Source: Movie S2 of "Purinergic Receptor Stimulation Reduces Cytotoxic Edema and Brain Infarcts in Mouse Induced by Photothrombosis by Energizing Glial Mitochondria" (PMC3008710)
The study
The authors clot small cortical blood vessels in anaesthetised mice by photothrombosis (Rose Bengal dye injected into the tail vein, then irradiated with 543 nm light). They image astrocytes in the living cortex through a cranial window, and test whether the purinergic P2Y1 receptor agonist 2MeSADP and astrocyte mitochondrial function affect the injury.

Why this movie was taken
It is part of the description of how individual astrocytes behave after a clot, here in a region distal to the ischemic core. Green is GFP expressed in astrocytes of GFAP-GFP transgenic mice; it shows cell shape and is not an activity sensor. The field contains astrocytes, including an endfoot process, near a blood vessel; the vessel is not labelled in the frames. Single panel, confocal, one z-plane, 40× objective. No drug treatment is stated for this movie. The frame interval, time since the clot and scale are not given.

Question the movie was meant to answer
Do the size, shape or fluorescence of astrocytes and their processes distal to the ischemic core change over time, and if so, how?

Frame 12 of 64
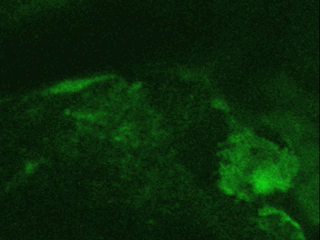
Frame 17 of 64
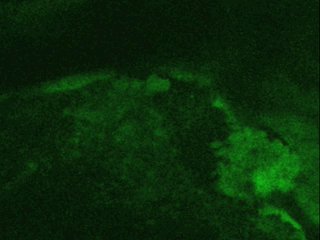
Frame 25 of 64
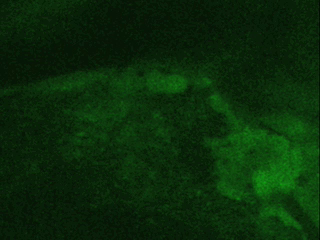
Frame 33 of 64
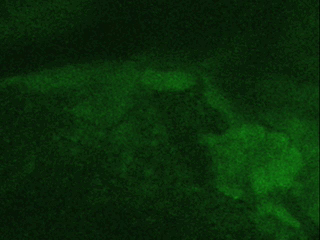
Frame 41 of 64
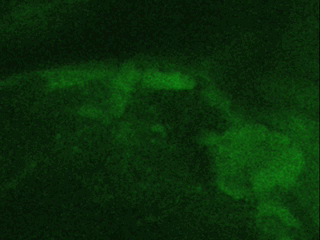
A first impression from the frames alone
A smooth sausage-shaped bulb forms just beyond the endfoot's end and lengthens along the vessel. Seen: a small knob becomes a row of rounded lobes (frames 13-17). One lobe becomes a smooth bulb and lengthens along the border until about frames 33-41, while the adjoining shaft widens and dims. Inference: a local endfoot compartment takes up water and is shaped by the vessel wall, so it lengthens rather than rounding. Its sharp ends suggest a barrier or narrow neck between bulb and shaft. Moving tissue could instead bring an existing lobe into the plane, but its gradual in-place growth fits that less well.

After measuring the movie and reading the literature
Swelling astrocyte endfoot grows a sausage along vessel
In one astrocyte in a living mouse brain near a stroke, a smooth lobe appears beyond the end of a swelling endfoot, lengthens one way along the vessel border from a nearly fixed rear edge, then brightens and breaks up; the paper reports the swelling and shrinking but not this pattern, and a single focal plane cannot prove it is volume growth.

The tests that would decide this cannot be run: there are no neighbouring planes, no vessel label and no photobleaching. What follows rests on one lobe, at one endfoot, in one movie.

After a small cortical clot, astrocytes take up water. Does an endfoot make a bulb that lengthens along the vessel, or does tissue movement bring a ready-made lobe into the plane?

The observation holds. A knob sits at the endfoot's end from frame 1. Beyond it the plane is empty through frame 13; lobes appear in frames 14-16 and one becomes a smooth sausage. After drift correction its rear edge stays at 146.7 +/- 1.0 px in frames 15-27 while the tip moves from 161 to 188, slowing, and peaks near 197. The shaft widens and dims, and the neighbouring soma fills out early. Later the sausage brightens and splits.

Most likely this is real swelling of a distal endfoot lobe. A lobe drifting in from another plane should first show as haze and move at both edges; neither was seen. This is not decisive. Other structures fade in the same frames, one nearly for good; frames 28 and 58 jump; and lobe signal rises by over half in frames 33-41 at little change in area. An oblique process crossing the plane could look similar.

The first reader's mechanism needs correcting. A sealed compartment that only took up water would dilute its GFP. Instead in-plane signal rose at least 2.4-fold in frames 15-26 with steady brightness, so cytosol flowed in or more lobe entered the plane. In frames 41-47 total signal is flat and the core brightens, as if water left and GFP stayed, but the area loss is large only at a moving threshold and 13% at fixed ones. The rear step may be a neck, a thickness change or a cell border. Shaping by the vessel wall is inferred.

Movie S1 does not repeat it in full: a vessel-side process advances, but its inner parts slide too and it is lost.

The paper states that the endfoot swells and then shrinks. The figures opened do not show the lobe. Reversible endfoot swelling in spreading depression reaches a similar peak without aquaporin-4, which weakens aquaporin-4 deficiency as a deciding test.

So this is a known kind of event with a shape I did not find described, seen once. Fast z-stacks with a plasma dye would separate volume from movement; photobleaching the lobe would test exchange with the shaft.

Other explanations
1. Axial movement or focus: swelling tissue slides an oblique existing process through the single plane (about 0.28). For: left tip fades 66 to 1 and branch 89 to 24-26 by frames 27-30, and the left tip stays faint; frames 28 and 58 jump; bulb signal rises at nearly constant area in frames 33-41. Against: nearly fixed rear edge, sharp front, no preceding haze. An oblique tapered process could still mimic this.
2. The lobe belongs to a neighbouring astrocyte or a second endfoot (about 0.1). For: persistent rear step; bulb brighter than shaft from frame 18; another process just to the right. Against: the first lobes are in line with the knob at the endfoot's end.
3. Motile extension into a vacant site (under 0.05): the lobe is mostly gone by the end of the movie, and no coverage loss is seen.
4. Lateral drift, saturation, noise or bleaching alone: excluded; the pattern survives drift correction and is far above noise.

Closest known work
Nearest: PMC3008710 (source; passages and Discussion opened): same movie, endfoot swells then shrinks.
Nearest outside it: PMC6594042 (opened): endfeet around penetrating arterioles in GFP mice swell about 67% in cross-section during spreading depression and recover, to a similar peak without aquaporin-4. Same: reversible endfoot swelling in vivo. Differs: no clot; cross-section only; no lobe lengthening along a vessel in the passages read.
What is left as new: the form of one event - a lobe growing one way from a nearly fixed rear edge, with signal gained rather than diluted.
PMC8980042 (opened): astrocytes extend processes to vacant vessel stretches after ablation or photothrombosis; replacement by neighbours, not reversing swelling.
PMC4245134 (opened): alpha-syntrophin loss, which removes perivascular AQP4, reduces process swelling in slices; not this lobe.
PMC3137632 (opened): depolarization swelling; no endfoot lobes in passages read.
PMC8293990 (not opened; abstract opening only): blebbing in pyroptotic astrocytes.

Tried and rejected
Rigid drift: rejected; the pattern survives drift correction. Focus mirror: the self-similarity matrix shows no anti-diagonal band, only partial return to early frames; this does not exclude axial movement. First segmentation merged the middle segment in places. A first edge script failed and was rewritten. My first statement that area halves in frames 41-47 is withdrawn as threshold-dependent. Tip width after frame 29 is unreliable because the tip tapers and then splits. Closed-compartment dilution test: fails in growth, only suggestive in frames 41-47.

